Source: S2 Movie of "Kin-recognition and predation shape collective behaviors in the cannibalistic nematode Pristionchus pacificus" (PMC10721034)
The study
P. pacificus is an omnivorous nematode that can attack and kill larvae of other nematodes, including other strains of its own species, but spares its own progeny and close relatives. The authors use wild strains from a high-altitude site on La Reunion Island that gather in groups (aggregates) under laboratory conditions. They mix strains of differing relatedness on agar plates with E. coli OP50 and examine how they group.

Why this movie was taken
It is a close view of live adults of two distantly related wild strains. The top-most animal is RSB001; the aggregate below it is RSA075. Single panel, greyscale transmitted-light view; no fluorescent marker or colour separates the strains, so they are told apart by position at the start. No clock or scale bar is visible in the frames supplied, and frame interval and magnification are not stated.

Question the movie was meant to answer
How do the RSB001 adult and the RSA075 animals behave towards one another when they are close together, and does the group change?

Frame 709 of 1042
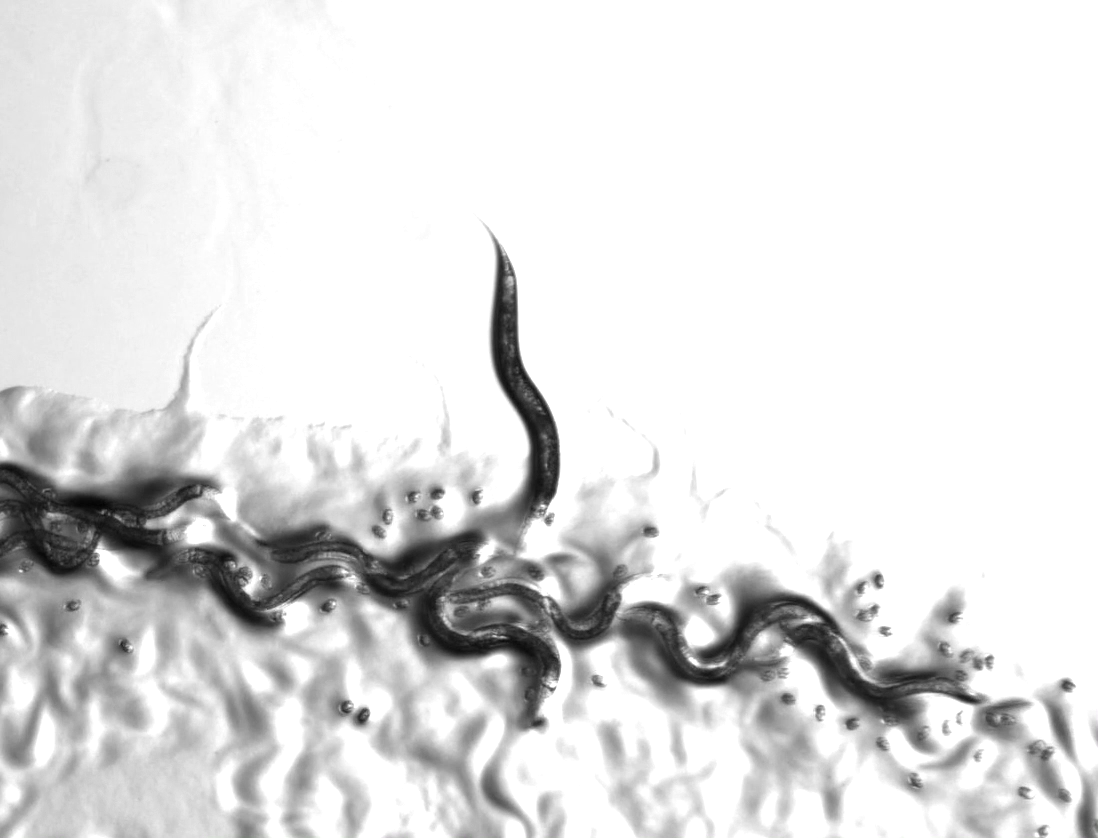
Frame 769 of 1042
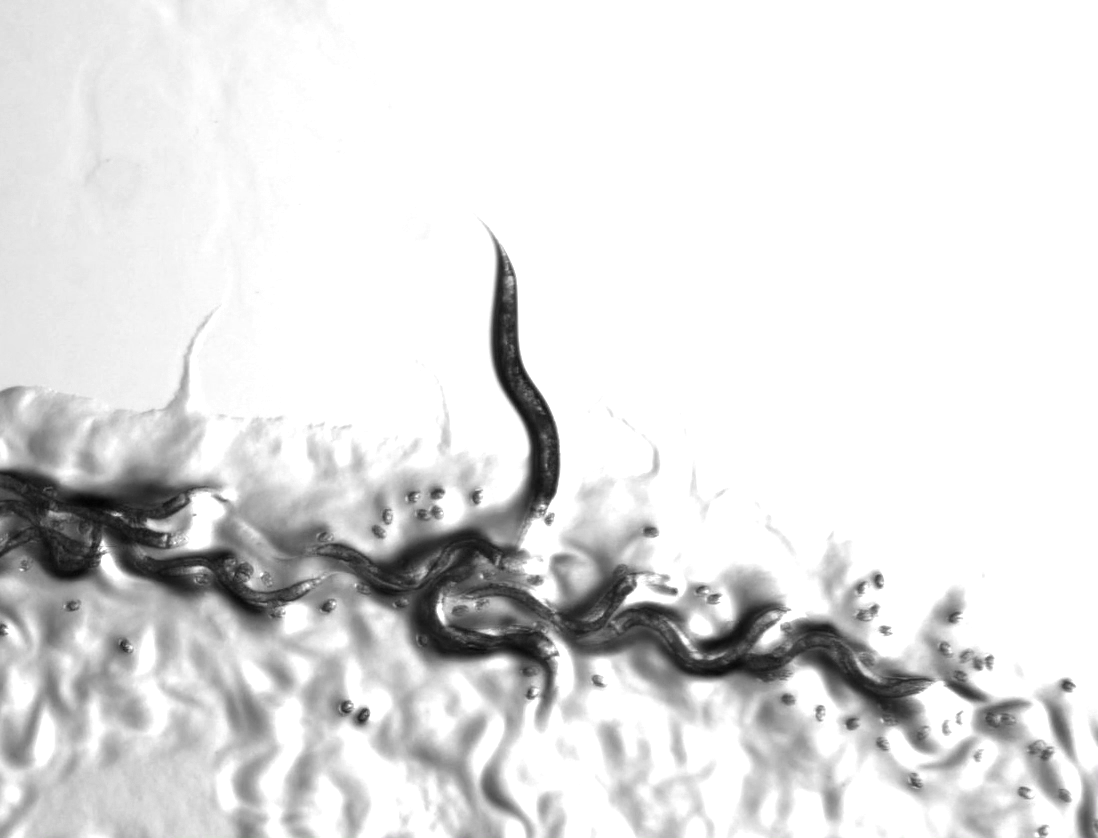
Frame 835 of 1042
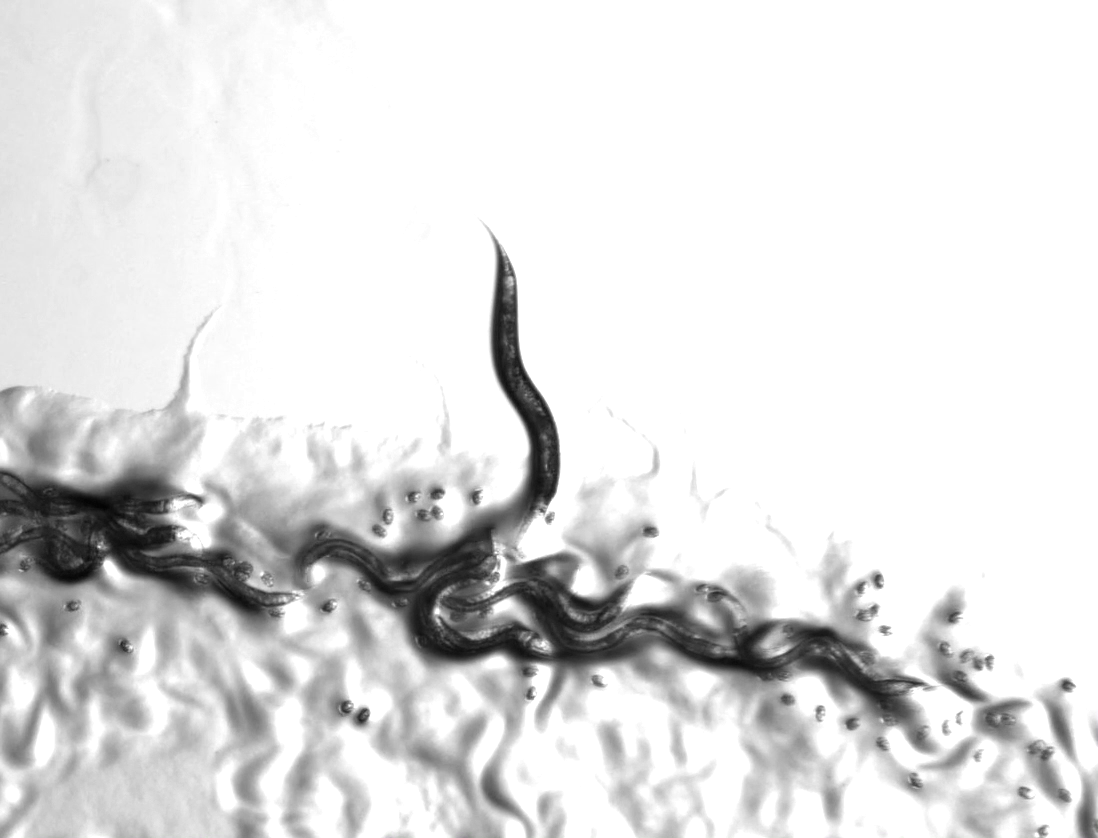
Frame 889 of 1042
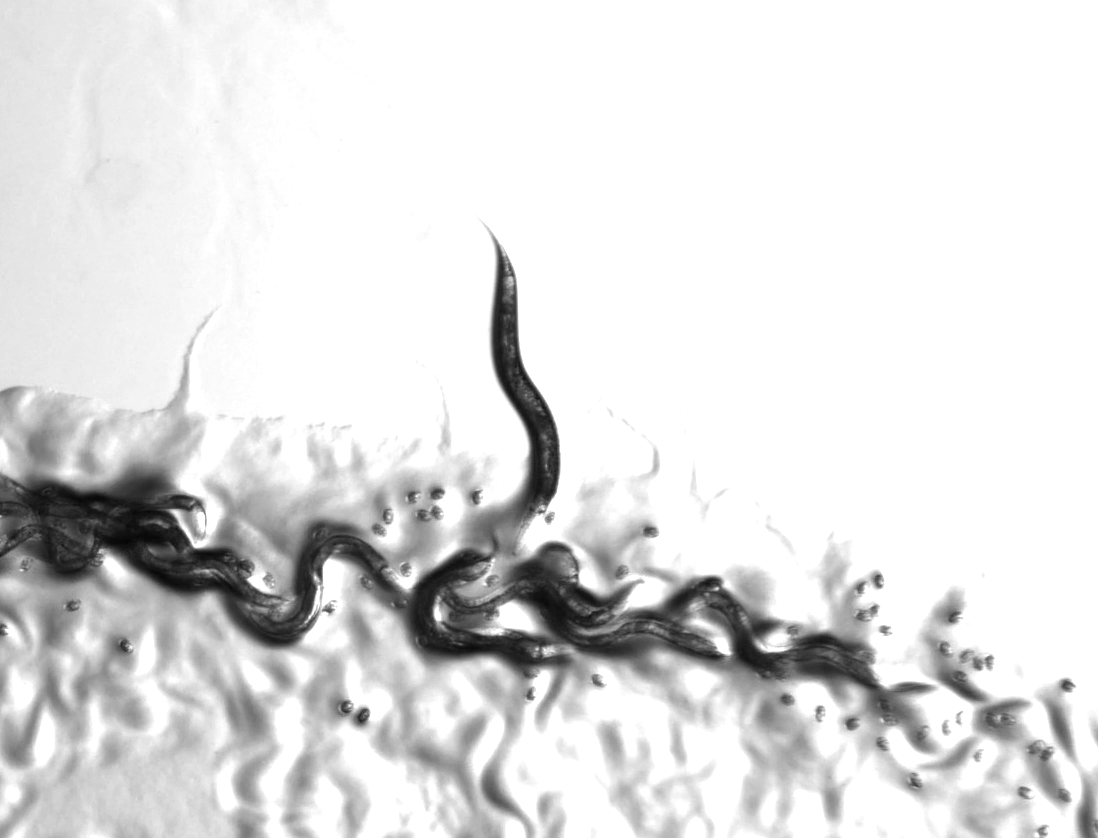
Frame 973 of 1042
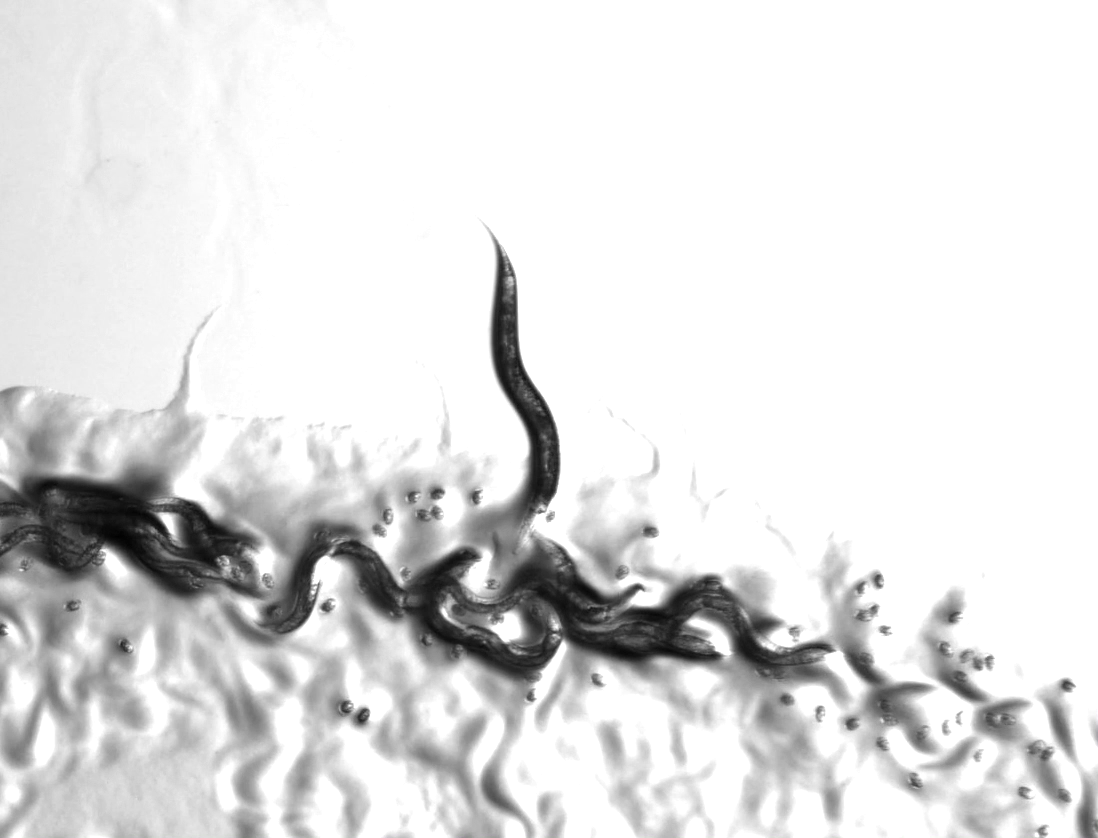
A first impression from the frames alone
RSB001 stays frozen even when the body beneath its nose leaves and others come and go. Seen: RSB001 keeps nearly the same S-shaped posture from about frame 300 to 982. The RSA075 arch leaves its nose at about 620-655, a newcomer arrives and retracts at about 769-863, and another front curls up beside it from about 863. No change in trunk posture accompanies any of these events, while every neighbouring clump moves. The pale head can be seen lying in an open, fluid-filled gap from about 685. Known: nematodes on food can dwell or become quiescent. Inference: one sustained contact or one bitten partner is not what holds it in place. A quiescent or dwelling state, local feeding, an oxygen or chemical cue at this spot, or capillary restraint fit better. This narrows the notes' list of explanations.

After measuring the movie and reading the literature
Worm parked at a group's edge stays still
One worm parked at the edge of an unrelated group held its body still while neighbours repeatedly moved at its nose, much as a worm of the same strain did elsewhere without the other strain close by, which looks like an ordinary stop.

What cannot be tested comes first. The files give no clock, no resolved mouth or tooth movement, no prodding and no replicate encounter. So the state of the still worm, and the reason it stopped and later left, remain inference.

What is seen is one RSB001 animal holding its trunk still. From about frame 281 to 975 it drifts no more than 0.15 px, while the RSA075 bodies below vary about twelve times more. The same measures pick up its movement before 260 and after 977. Around its nose, neighbours moved in eight separate bouts between 273 and 879. In 8 of 8 the trunk's net shift was at most 0.08 px and the animal did not leave. The partner it first touched slipped away at about 611-641. For this animal, then, one sustained contact is not what held it.

'No change' is too strong for the head. The bulb region changes when neighbours move (rho 0.27, p<0.01), and the trunk makes a 0.1 px blip at 545. Fluid-film pulling or altered shading could cause both; active adjustment is possible.

An ordinary stop fits best. Dwelling is a described state of this species, though predatory states are slow too. In S1 one RSB001 also stays put, for 119 of 119 frames, mostly with no detected RSA075 close by. That is one hand-picked animal, enough to show that RSA075 contact is not required, not how common such stops are. A search for rhythmic motion in the bulb found none, although a 0.1 px injected oscillation would have shown. Because feeding movements are chiefly further forward, this does not exclude feeding.

The ending is tempting but weak. An RSA075 front came close to the neck at about 921-929, seemed to lie on it from about 945-951, and RSB001 began to withdraw at 977. That is 1 event. RSB001 tolerated the approach for about 48 file frames, and none of the eight earlier bouts produced exit. A spontaneous departure is at least as likely, and a bite is not visible.

The paper describes the opposite interaction, a probable RSB001 bite and a temporarily departing RSA075, and escape after bites on adults. Figs 1-3, S2 and S3 contain no single-animal timeline. The closest work opened, PMC12867699, already describes dwelling. What is left is a single, well-measured example of a known kind. Tooth-level imaging with a clock, across many encounters including own-strain neighbours, would be needed to go further.

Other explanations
1. One sustained bite or grip (0.05). For: early contact, called a probable bite by the authors. Against: the arch left at 611-641 and RSB001 stayed.
2. Successive bites or predatory feeding (0.10). For: low velocity, bulb changes with neighbours. Against: no clear target for much of 661-740, no bulb rhythm.
3. Sleep-like quiescence (0.12). For: stillness, no bulb rhythm. Against: nothing decisive; arousal untested.
4. Capillary restraint (0.08). For: the head lies in a fluid film. Against: most of the trunk is outside the clump and it later withdraws. The S1 animal's wetting is unknown.
5. Oxygen or chemical cue at the border: known to place these strains there; compatible with dwelling, untested here.
Cause of exit, separate question, n=1: spontaneous 0.6; touch without bite 0.25; bite by RSA075 0.15. Against contact: about 48 file frames of close approach, or 26-32 of apparent contact, without response, and no exit in 8 of 8 earlier bouts.

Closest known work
Nearest opened: PMC12867699 (opened, passages): P. pacificus states include dwelling and low-velocity predatory states; contact can drive avoidance or predation. Same: slow or stationary states. Differs: larval C. elegans prey, no strain aggregates. Left as new: only that one RSB001 held its trunk through 8 of 8 neighbour bouts beside RSA075.
PMC10721034 (source, opened): RSB001 probable bite and RSA075 leaving; not the still animal.
PMC5730589 (opened, passages): clumping and bordering to avoid hyperoxia; no single-animal stops.
PMC12205622 and PMC6736843 (abstracts only): C. elegans quiescence on trapping, and RIS stopping with posture held; other species and causes.

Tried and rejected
Contact-triggered exit as headline: lowered after counting 8 of 8 earlier bouts with no exit and about 48 frames of tolerated approach. Rhythm test without control: replaced by one with injected motion; the bulb is still a poor place to see feeding, and the injection is a rigid shift only. Trunk twitches timed to neighbours: p 0.11; the bulb box gives p<0.01 but also sees the fluid film. Neck-box registration: contaminated by neighbours. Equal stillness in RSA075 in S1: withdrawn. Real time: not recoverable.

